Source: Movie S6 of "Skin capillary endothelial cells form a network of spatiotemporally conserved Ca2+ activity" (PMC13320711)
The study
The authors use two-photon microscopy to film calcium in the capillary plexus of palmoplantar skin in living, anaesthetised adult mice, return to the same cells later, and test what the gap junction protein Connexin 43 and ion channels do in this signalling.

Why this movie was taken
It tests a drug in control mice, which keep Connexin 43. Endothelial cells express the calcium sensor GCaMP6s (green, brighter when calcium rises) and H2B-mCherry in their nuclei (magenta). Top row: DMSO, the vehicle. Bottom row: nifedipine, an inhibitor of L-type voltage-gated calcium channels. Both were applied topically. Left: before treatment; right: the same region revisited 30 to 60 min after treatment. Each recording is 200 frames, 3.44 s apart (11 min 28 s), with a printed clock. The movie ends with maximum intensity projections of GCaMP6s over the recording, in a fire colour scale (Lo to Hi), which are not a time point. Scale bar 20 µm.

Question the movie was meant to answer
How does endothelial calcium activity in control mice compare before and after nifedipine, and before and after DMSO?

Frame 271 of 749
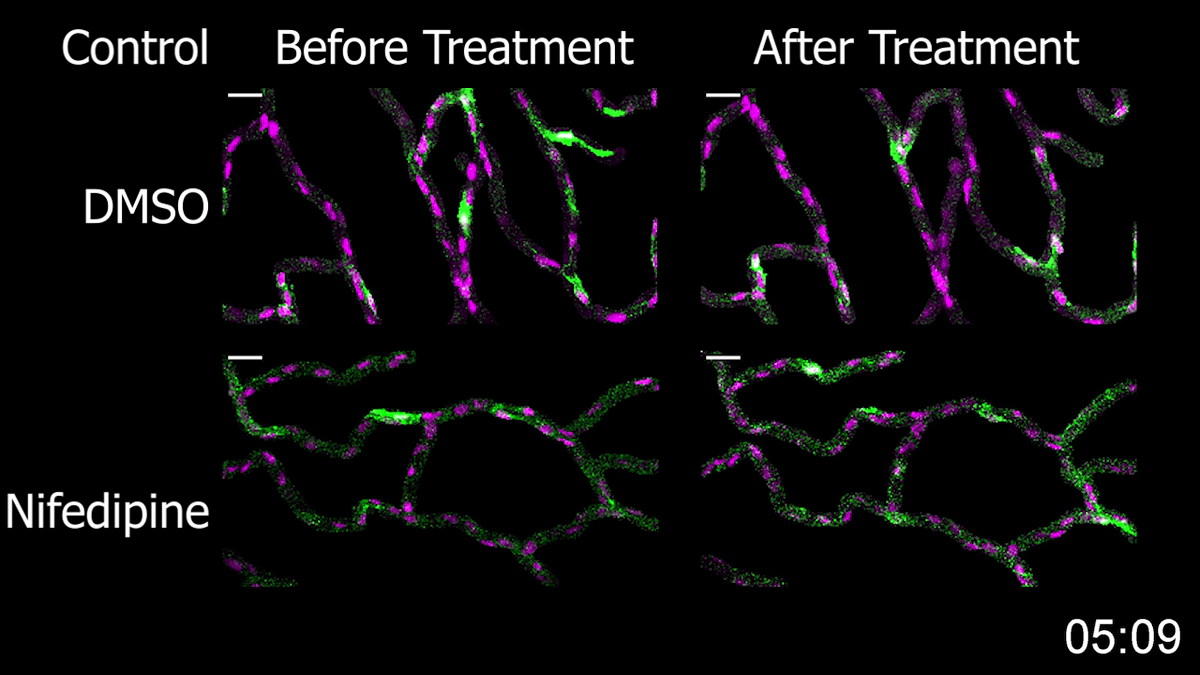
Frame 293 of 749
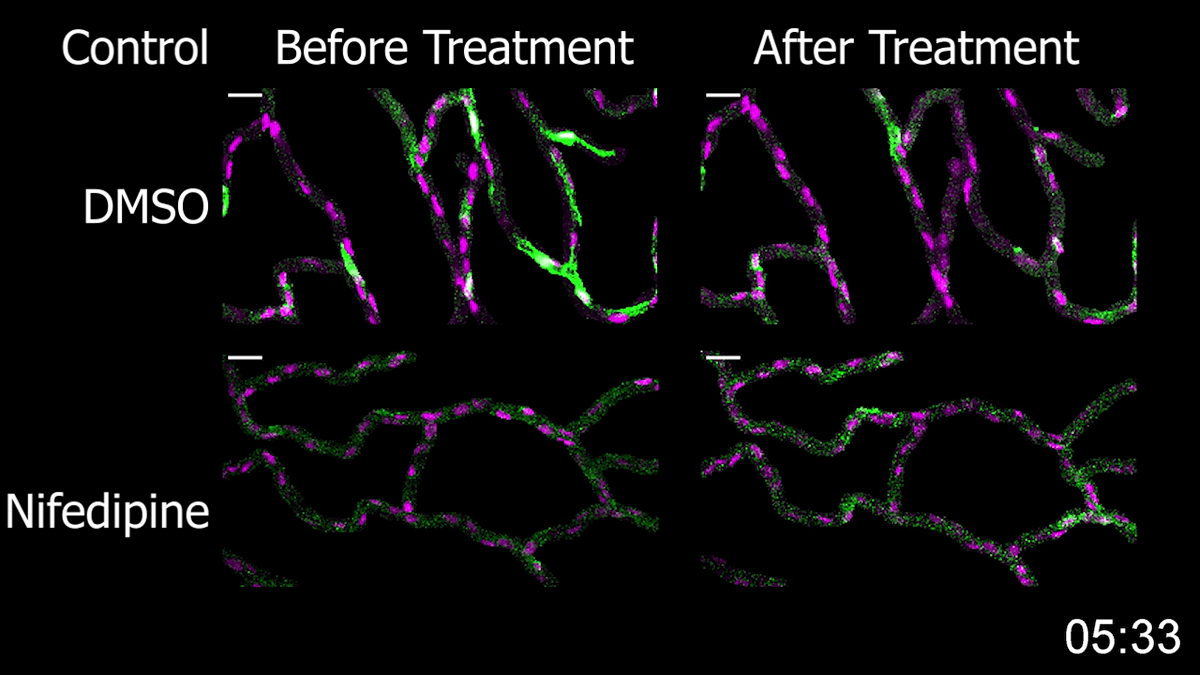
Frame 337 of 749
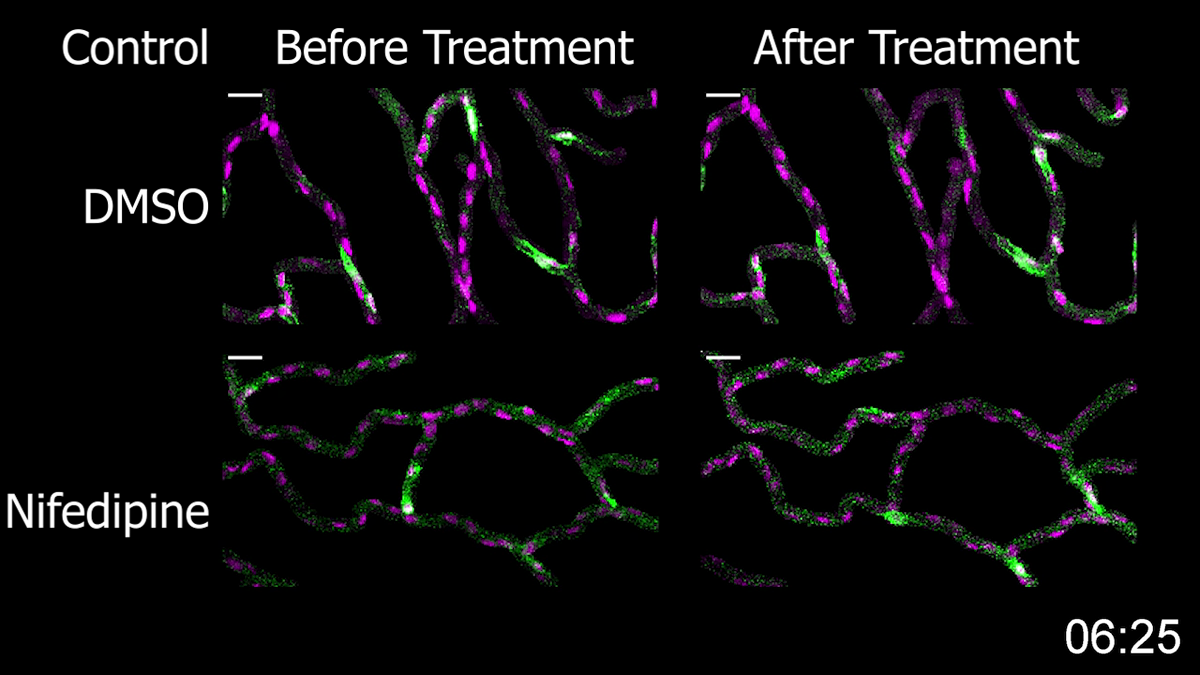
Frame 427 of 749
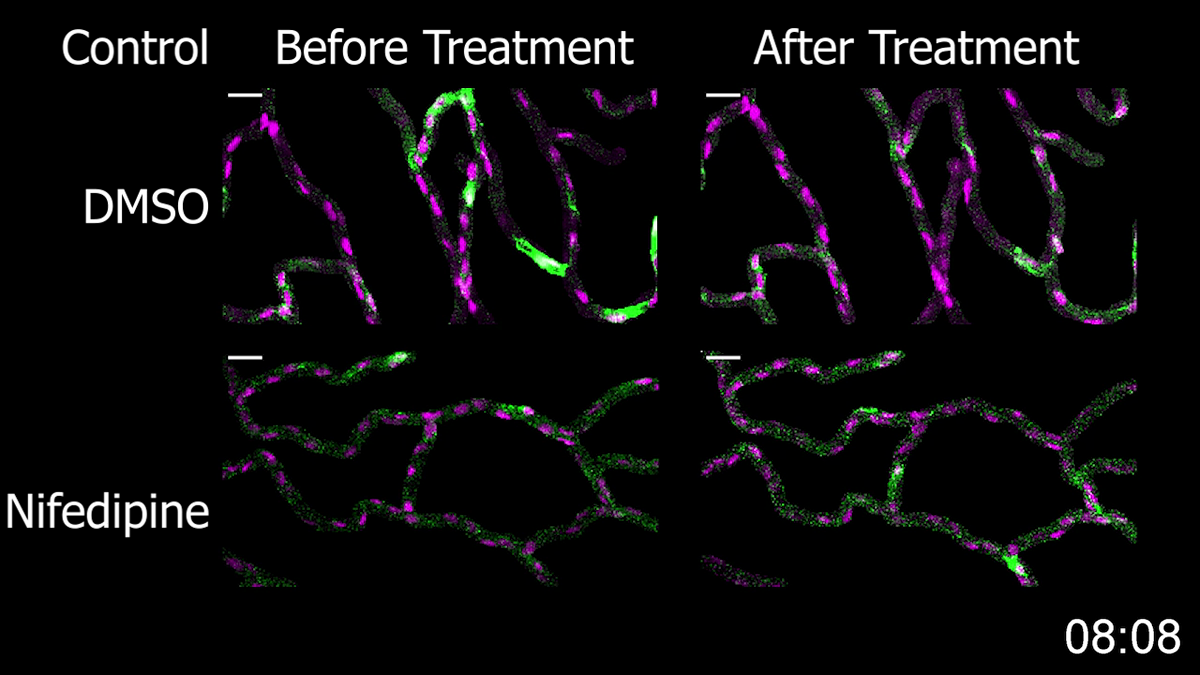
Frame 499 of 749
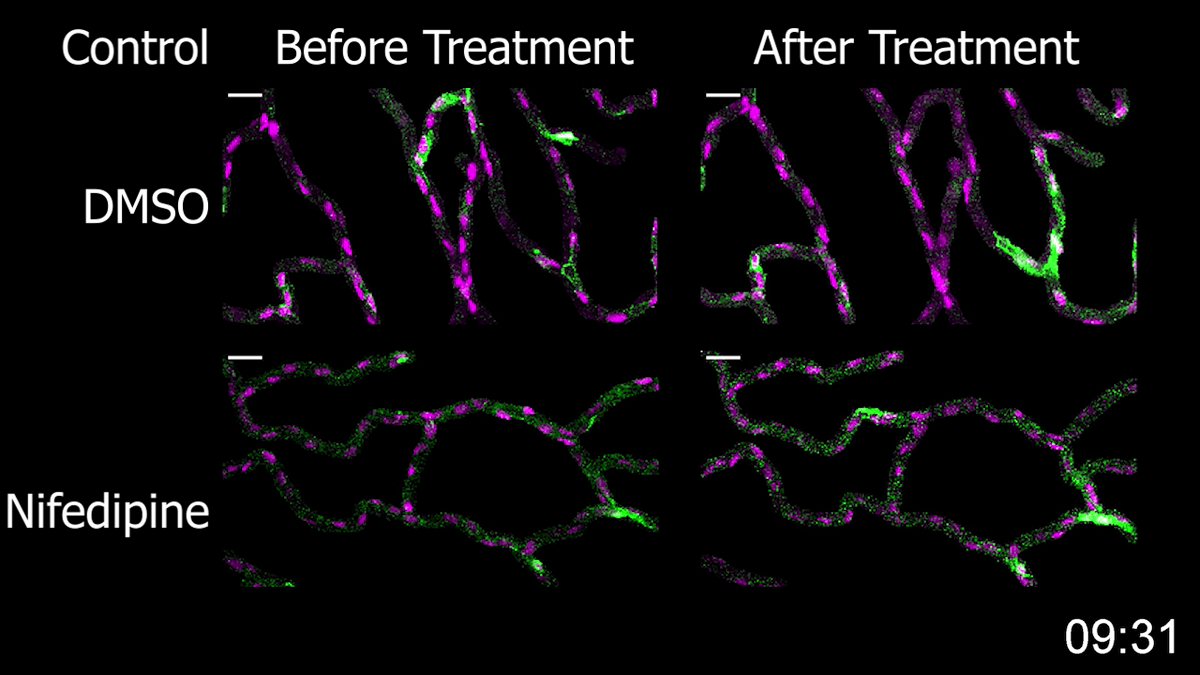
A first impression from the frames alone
A small focal calcium spot seems to stay lit between plateaus and to precede whole-cell rises. Between plateaus the cell is mostly dim, but a small bright spot or short thin line remains on the upper edge of the limb at 05:30-05:50 and at 08:36-09:24. Whole-cell rises follow at about 06:14 and 09:31. At 03:05 the far outlined end of the same cell is lit while the body near the junction is weaker, and the body is high by 03:26. This suggests a fixed subcellular initiation site, probably a store-release or entry cluster at a cell border. The notes mention no local trigger here.

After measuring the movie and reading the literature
A fixed calcium spot stays lit between waves
In one capillary of a living mouse's paw, a spot about 3 micrometres wide at the vessel edge lit up on its own once, for about 45 seconds, before a control treatment and was lit in all 200 frames afterwards, and whether it starts the larger calcium rises around it is not settled.

The reader saw a small spot on the edge of one capillary limb that stays lit when the cell goes dim, and proposed that it starts the cell's calcium rises. The spot is real. Triggering is not shown.

The tests that would settle it cannot be run here: unclipped and faster data, labelled cell borders, a calcium-independent marker, a channel or store block.

After DMSO the spot, about 11 µm², is lit in 200 of 200 frames while the body swings between dim and nearly saturated. A spot that is always on precedes everything, so this alone says nothing about triggering. Its core is clipped. Its rim shows no step before onsets, and in 2 of 4 rises the far end of the cell comes first.

An inert clump is the obvious deflation, but the before recording argues against it. At the same place, within 2 µm, a spot outlasts a fading plateau, brightens, then fades, once, over roughly 45 s. Several measurements temper this. The surroundings are not fully silent (body 85 at frame 165). Red at the spot is slightly higher during the episode, which display bleed-through or a real object could explain. The site is raised even in quiet frames, so thicker cytoplasm may contribute. And spot and body brightness correlate (0.69 before, 0.80 after).

The before recording gives the trigger idea some support: the spot crosses threshold ahead of the left end in 5 of 8 onsets and ahead of the right limb in 5 of 9, mostly by one 3.44 s frame. But the left end is first in 3 of 8, a raised baseline favours the spot, and in frame 139 a broad stretch of edge lights together.

One of five other movies, S1, has a similar compact spot, lit twice at one place while a nearby vessel patch stays flat. S3, S4 and S7 were scanned with an unspecific detector, so absence there is not shown.

My reading, at about 50%, is a fixed site of local calcium in one endothelial cell; a trapped or damaged pocket, or a neighbour's tip, remain open. Nothing can be said about DMSO, or about capillaries in general. In what I read, the paper does not describe such sites, and Fig. 3A merges this one into a white limb; its supplementary figures were not viewed. Fixed endothelial calcium sites and minute-long local capillary events are known, so this is a new case of a known kind; only its persistence is unusual.

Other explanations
1. Reporter aggregate or autofluorescence (about 10%): fits the near-constant after trace, the reader's own refuter. Against: it came on and faded at this site before DMSO.
2. Bleb, vesicle or damaged pocket with calcium-saturated sensor (about 20%): fits the round shape, the steady after state and the slight red rise. Against: the site was mildly raised from the start and the first episode faded. Not excluded, above all for the after recording.
3. Tip of a neighbouring or overlying cell, or a thick edge in the maximum projection of 3 µm steps (about 25%, overlapping the best reading): small right-hand events end near the spot. Against: left-right correlation has no clear minimum at the spot (0.83-0.85 after, 0.82-0.85 before).
4. Focus or motion (about 5%): the spot is in place and nuclear red shows no step, but drifts down slowly.
5. Adherent blood cell: unlikely; sensor is VE-cadherin-Cre driven and the site recurs.
6. DMSO effect: cannot tell from one site.

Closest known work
Nearest opened: PMC10706333 (review, passages). It describes calcium pulsars, spatially fixed IP3-receptor signals of about 14 µm² repeating at the same sites at myoendothelial projections, and in vivo brain capillary endothelial events from subsecond to about 1 min. Same: small fixed site, capillary endothelium in vivo, similar length to the before episode. Left as new: skin, and one site lit through an 11.5 min recording (clipped).
PMC11213468 (opened, passages): focal TRPV4 calcium entry at the downstream end of arterial endothelial cells; same idea of a fixed domain, different vessel and oscillating.
PMC7817837 (not opened; abstract): calcium rises in expanding membrane blebs, relevant to rival 2.
The primary brain-capillary paper was not available.

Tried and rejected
Lead in the after recording: rim shows none, spot core clipped so threshold order is not usable. Lead in the before recording: present in 5 of 8, but biased and shared with a broad stretch of edge, so not accepted as triggering. Spot as a sharp border between two cells: no correlation minimum there. Automated search: the first version did not list the known after spot and picked up clock digits; later versions recover it with many false candidates, so no rates are given.

